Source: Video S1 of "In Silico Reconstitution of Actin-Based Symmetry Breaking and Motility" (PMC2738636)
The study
The authors rebuild actin networks from purified proteins on the surface of micron-sized beads, and compare how these networks behave with a computer model that treats the network as particles joined by breakable springs.

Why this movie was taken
It is the basic experimental record against which the simulations are compared. No cells are present. A polystyrene bead, 5 µm in diameter and evenly coated with ActA (which activates the Arp2/3 complex to nucleate actin filaments at the bead surface), is placed in a mix of actin, Arp2/3 complex, capping protein and ATP, with BSA and methylcellulose. The bead is held closely between slide and coverslip so that it stays in focus. Single panel; the red signal is presumably fluorescently labelled actin (the label for this movie is not stated), and the bead itself appears dark. 80 frames; the frame interval is not given and no clock or scale bar is printed, but the 5 µm bead gives the scale.

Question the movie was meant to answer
How do the shape and density of the actin network around a uniformly coated bead change over time, and what, if anything, happens to the bead's position?

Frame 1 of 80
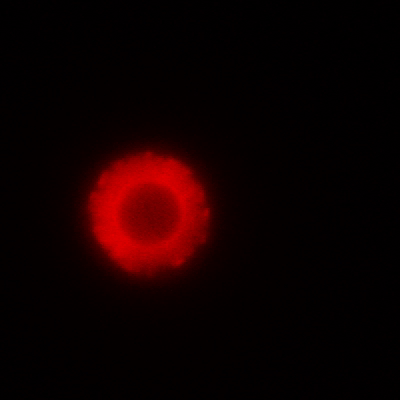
The system is a minimal, cell-free version of the actin machinery that *Listeria* uses to propel itself. ActA on the bead activates Arp2/3 complex, which branches new filaments off existing ones, while capping protein soon stops each filament growing, keeping the network short-branched and stiff. Because assembly is confined to the bead surface, new network must insert beneath the old, pushing earlier layers outward. On a curved surface those layers have to stretch around their circumference as they move out, so tension should build in the outer shell while the bead is squeezed. The experiment asks whether this evenly driven shell stays symmetric or yields, and what that does to the bead.

Assembly is already well under way: a closed actin shell about 2 µm thick, scaled from the 5 µm bead, surrounds the bead on all sides. The bead sits near its centre, so there is no sign yet of net displacement. The shell is not perfectly uniform, however. Its outer edge is ragged, with small notches, and the network looks somewhat dimmer on the right and lower right. These could be thinner or weaker places where stress might concentrate, but uneven illumination could also explain the dimness, and one frame cannot show tension.

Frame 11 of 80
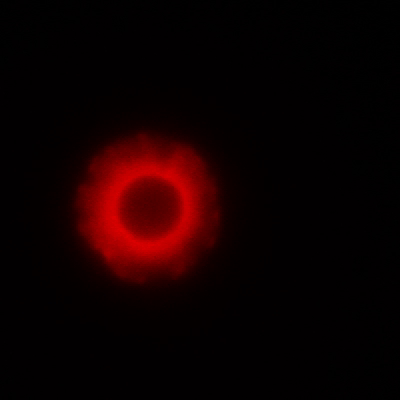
The actin shell keeps growing from the inside, and its older layers are being carried outward and apart. It thickens on every side, from a little over 2 µm to roughly 3 µm, while the bumps and notches on its rim persist and move outward with it. That is what insertion of new network at the ActA surface predicts; growth at the outer edge would tend to bury those marks.

Dense actin now hugs the bead, fading steadily toward the rim. The rim's circumference has grown about 20%, so stretching probably thins the old network, though bleaching of older actin could add to the fading. The notches at the top and bottom have broadened into dim, shallow clefts, consistent with outer links giving way under circumferential tension, but the dense inner layer remains closed. Bead and shell drift slightly together and the bead stays nearly central, so symmetry has not clearly broken and there is no sign of propulsion yet.

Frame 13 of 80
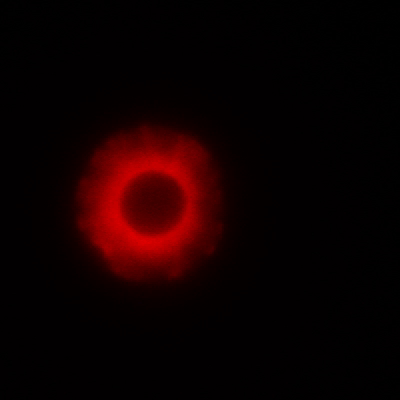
The actin shell is losing its even density, probably because it has begun to yield on one side. The dense inner layer narrows and dims on the bead's right flank, especially toward the upper right, but stays thick and bright at the lower left. On that right flank, a rim lump at the lower right slides down and away from the upper-right shoulder, so the arc between them widens by several degrees around the bead. Uneven illumination cannot move rim marks apart; local stretching, with links breaking or sliding, can. A locally slower supply of new actin could add to the dimming, but ActA is evenly coated.

The bead has shifted about 0.4 µm up and right, broadly toward the weakening side. Most of the shell moves with it, so this may be largely drift rather than propulsion. No open gap reaches the bead. The top and bottom clefts noted earlier have not deepened clearly, making the right flank the likelier failure site.

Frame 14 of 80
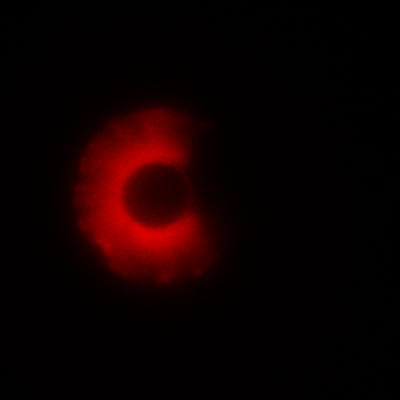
The actin shell has ruptured on the right flank, the site the earlier weakening pointed to, and symmetry is now broken. In a single frame interval, after many frames of slow thickening, the network parts through its full depth and exposes about 75–80° of the bead's circumference. The cut ends recoil: the lower-right rim lump swings roughly 20° around the bead, away from the gap, while the upper arm swings up and back. Local disassembly would leave these marks in place, so this is better explained by the release of circumferential tension, with failed links loading their neighbours until the crack runs.

The bead moves about 0.7 µm up and right, toward the opening, while the lower-left rim barely shifts. Unlike the earlier drift, this is displacement relative to the shell, probably driven by release of the squeeze on the bead. A faint actin rim remains on the exposed surface; it could be newly nucleated network or a torn remnant. Sustained propulsion is not yet shown.

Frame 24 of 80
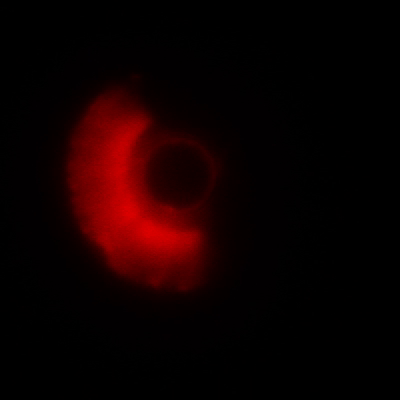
The actin shell keeps unbending after the rupture, and new assembly now appears to be pushing the bead out of it. The two arms swing apart, the upper one most, quickly at first and then more slowly, as expected when stored circumferential tension runs down. The lower-left rim barely moves, so the old shell hinges there into an open crescent.

The bead instead advances about 2.3 µm up and right. Its pace falls from about 0.4 to 0.2 µm per frame over the first few frames, alongside the slowing of the arms, then holds fairly even; recoil of the shell probably adds to the early motion and growth sustains the rest. The dense old lining is left behind, and a dimmer layer, about 1 µm thick, fills the space between. This is probably network built since the break, less compacted without a closed shell squeezing it; local monomer depletion could also lower its density.

The thin actin rim on the exposed side persists and becomes clearer, favouring fresh nucleation over a torn remnant. ActA therefore probably remains active all around, with the old crescent serving as backing for directional motion.

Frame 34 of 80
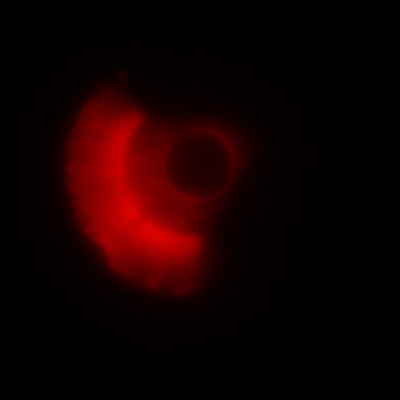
The bead is now moving by sustained propulsion: actin assembled at its rear surface pushes against the old shell and drives it forward. It advances another 1.8 µm or so up and right at a nearly even pace of about 0.18 µm per frame, while the dimmer layer behind it thickens by a similar amount, from about 1 to nearly 3 µm. No empty gap opens, so new network fills the space as fast as the bead leaves it. The old lining keeps its sharp inner edge, marking roughly where the bead surface lay at rupture.

The arms open only slightly more, the upper one most, so elastic recoil is nearly spent and growth probably supplies most of the motion. A small bright patch at the bead's lower left travels with it, suggesting little rotation in this plane.

On the leading side, the actin rim brightens and a faint haze spreads outward, probably network building there too, though out-of-focus signal may contribute. If it becomes cohesive, it could resist the advance; no slowing is evident yet.

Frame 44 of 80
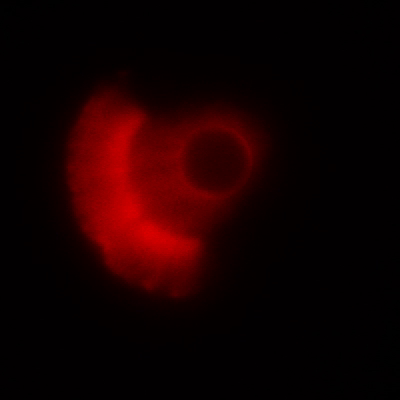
The bead is building a second actin shell around itself while still being pushed forward, though more slowly. It advances about 1.2 µm, against about 1.8 µm over the previous ten frames, and the network behind it thickens by about the same amount, to nearly 4 µm. The old upper arm has almost stopped and the lower one opens only slightly, so new assembly probably supplies nearly all the motion.

The front haze noted earlier is now a layer about 1–2 µm deep. It is thickest above and to the upper right, thinner at the lower right, and continuous with the network behind. It advances with the bead, as expected of actin built there by ActA. Some signal may come from above or below focus, since the bead's interior also brightens slightly.

Network just behind the bead also looks denser, perhaps because the front layer now holds the bead back and compacts the rear. That would explain the slowing, but monomer depletion could too. The new layer shows no break.

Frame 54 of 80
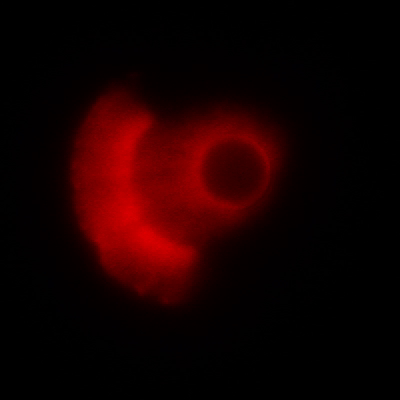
The bead is rebuilding the confinement it escaped: fresh actin is packing densely against its rear and upper flank while propulsion continues. Relative to the old crescent it advances about 1.1 µm, slightly less than before, and the network behind thickens to nearly 5 µm. A band just behind the bead has become clearly denser than the network laid down earlier. Simple monomer depletion would not readily explain a denser product, so growing resistance from the front layer is now the better guess: in other reconstituted branched networks, an opposing load slows growth and raises density (PMC9328761). Squeezing of finished network could add to this, and some slowing from depletion remains possible.

The second shell is uneven. Above the bead it has thickened to about 2 µm or more, but at the lower right it stays thin and dim. If tension builds as in the first shell, that could be its weak side; no break is visible.

The crescent hardly opens further. It and the network behind the bead turn together by about 5° clockwise, carrying the bead about 0.75 µm downward, so the bead's new rightward and downward course largely reflects this rotation, not a change in propulsion direction.

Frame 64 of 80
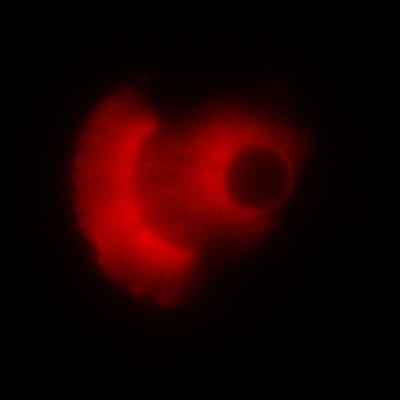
The second actin shell has broken at its weak lower-right side, so the system is repeating its cycle of confinement, failure and escape. The front layer thins and parts over the last few frames of this stretch, until only a faint rim covers about 70° of the bead's right and lower-right surface. Network on either side now ends in two splayed flaps. Depletion alone would not readily pull the layer apart into flaps, so rupture under circumferential tension is the better reading.

Relative to the old crescent, the bead advances about 1.6 µm, against 1.1 µm before. Its pace rises from about 0.1 to nearly 0.3 µm per frame as the front opens, then apparently eases. This supports the idea that the front layer was holding it back, and argues against monomer depletion as the main cause of the earlier slowing.

The network behind the bead has become denser and now forms a second crescent, separated from the first by the dimmer network built between breaks. The first crescent keeps its shape, turning only a few degrees, so its recoil probably contributes little. This opening takes about three frame intervals, against one for the first, perhaps because the second shell was uneven and partly open from the start.

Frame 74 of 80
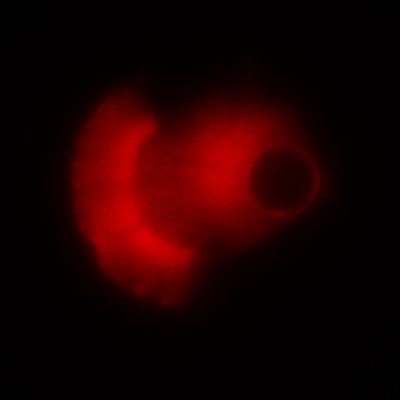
The bead is escaping its second shell as the torn network folds back and fresh actin fills in behind it. Relative to the first crescent it advances about 1.9 µm, up from 1.6 µm, with a burst of nearly 0.3 µm per frame early on that eases to about 0.15 µm per frame. Release of the front restraint probably drives the early burst, with network growth dominating later.

The dense second crescent no longer hugs the bead: a dimmer layer separates them, as after the first rupture. This repeats the sequence of dense shell, break, then looser filling, and supports a mechanical cycle over a steady fall in actin supply. The upper flap swings back from the bead's leading side and the lower one falls behind, consistent with tension relaxing.

The first crescent keeps its shape but rocks a degree or two, first one way and then back. That turning carries the network and bead together and accounts for most of the bead's slight downward course late on; measured against the crescent, its path is nearly straight. The off-centre break therefore does not clearly steer it. The leading actin rim persists, with a very faint haze ahead that may be the start of a third shell.

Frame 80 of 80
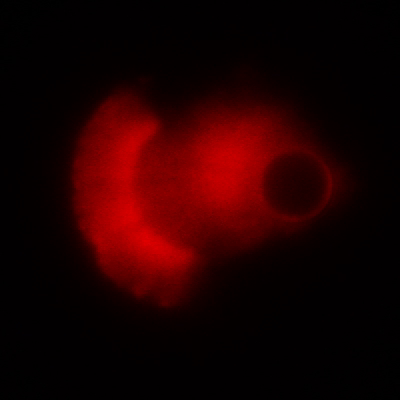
The bead has settled back into steady, growth-driven propulsion, and a third actin layer is probably starting at its front. It advances about 0.9 µm in six steps of broadly similar size, straight away from the first crescent; much of its slight downward course comes from the whole assembly turning by about 1°. The early burst after the second break is over. The present pace of about 0.15 µm per frame is only modestly below the 0.18 µm or so in the comparable phase after the first break, so assembly shows little sign of running down.

The second crescent stays put as the bead pulls away, and dimmer network fills the widening space, again without an empty gap. The haze ahead of the bead is now more distinct and reaches more than 1 µm out, supporting continued nucleation there. Its faintness and lack of visible tearing mean a third confinement or break is not shown.

Overall, this uniformly coated bead breaks symmetry mechanically, then moves in pulses, leaving dense crescents separated by looser network. Repeated stress build-up and rupture best explain that pattern, although the movie does not measure stress.

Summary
ActA on the bead activates Arp2/3 complex to branch new actin filaments at the surface, and capping protein keeps them short. New network inserts beneath older layers, which must stretch as they are pushed outward. The shell starts closed and nearly even (frame 1), thickens to about 3 µm (frame 11), then thins on the right flank (frame 13). Between frames 13 and 14 it splits through its full depth, and its ends recoil. The bead moves into the opening while the shell unbends into a crescent, mostly by frame 34. Growth behind the bead then probably drives propulsion, filling the space with looser network. By frames 44–54 fresh actin surrounds the bead again, denser behind it, and its advance slows from about 0.18 to 0.11 µm per frame. This second shell opens on its thin lower-right side over about three frame intervals (frames 61–64). The bead speeds up to nearly 0.3 µm per frame, leaves a second dense crescent, and settles near 0.15 µm per frame by frame 80. Real times are unknown because the frame interval is not given.

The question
The movie answers the question clearly for shape, signal density and bead position. A nearly symmetric shell thickens around a nearly central bead (frames 1–11), weakens on one side (13) and ruptures abruptly (14). It opens into a crescent with a dense inner lining (24–34), and the bead moves out through the gap. Confinement, slowing and a second opening follow (44–74), so motion is pulsed and the trail alternates dense and loose. The mechanism is answered only partly: rupture and recoil strongly suggest circumferential tension, but stress is not measured. One bead cannot show how general this is, and a third cycle is not shown by frame 80.

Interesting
1. The network may keep a record of past confinement. The dense crescents and the looser actin between them stay distinct to frame 80. I am moderately confident that density reflects resistance during growth, since load slows and densifies other reconstituted branched networks (PMC9328761); altered local assembly could also contribute. Applying known loads to this bead system while measuring density would test this.

2. A thin, bright actin rim persists on the bead's leading surface after each break (frames 34, 64, 80), yet no comparable rim stands out at the rear. Filaments there may stay near the surface or be swept sideways. Confidence is low, since surrounding network could mask a rear rim. Two-colour actin pulses and photobleaching would show where front actin goes.

3. Local weakness may choose where the shell breaks. The first shell dimmed on the side that failed, and the second failed where it was thin. Confidence is moderate. Whether the break site also steers the bead is not shown: its later downward course comes mostly from the whole assembly turning clockwise, and the path measured against the first crescent stays nearly straight after the second break. Laser-cutting chosen sites on many beads would test both.

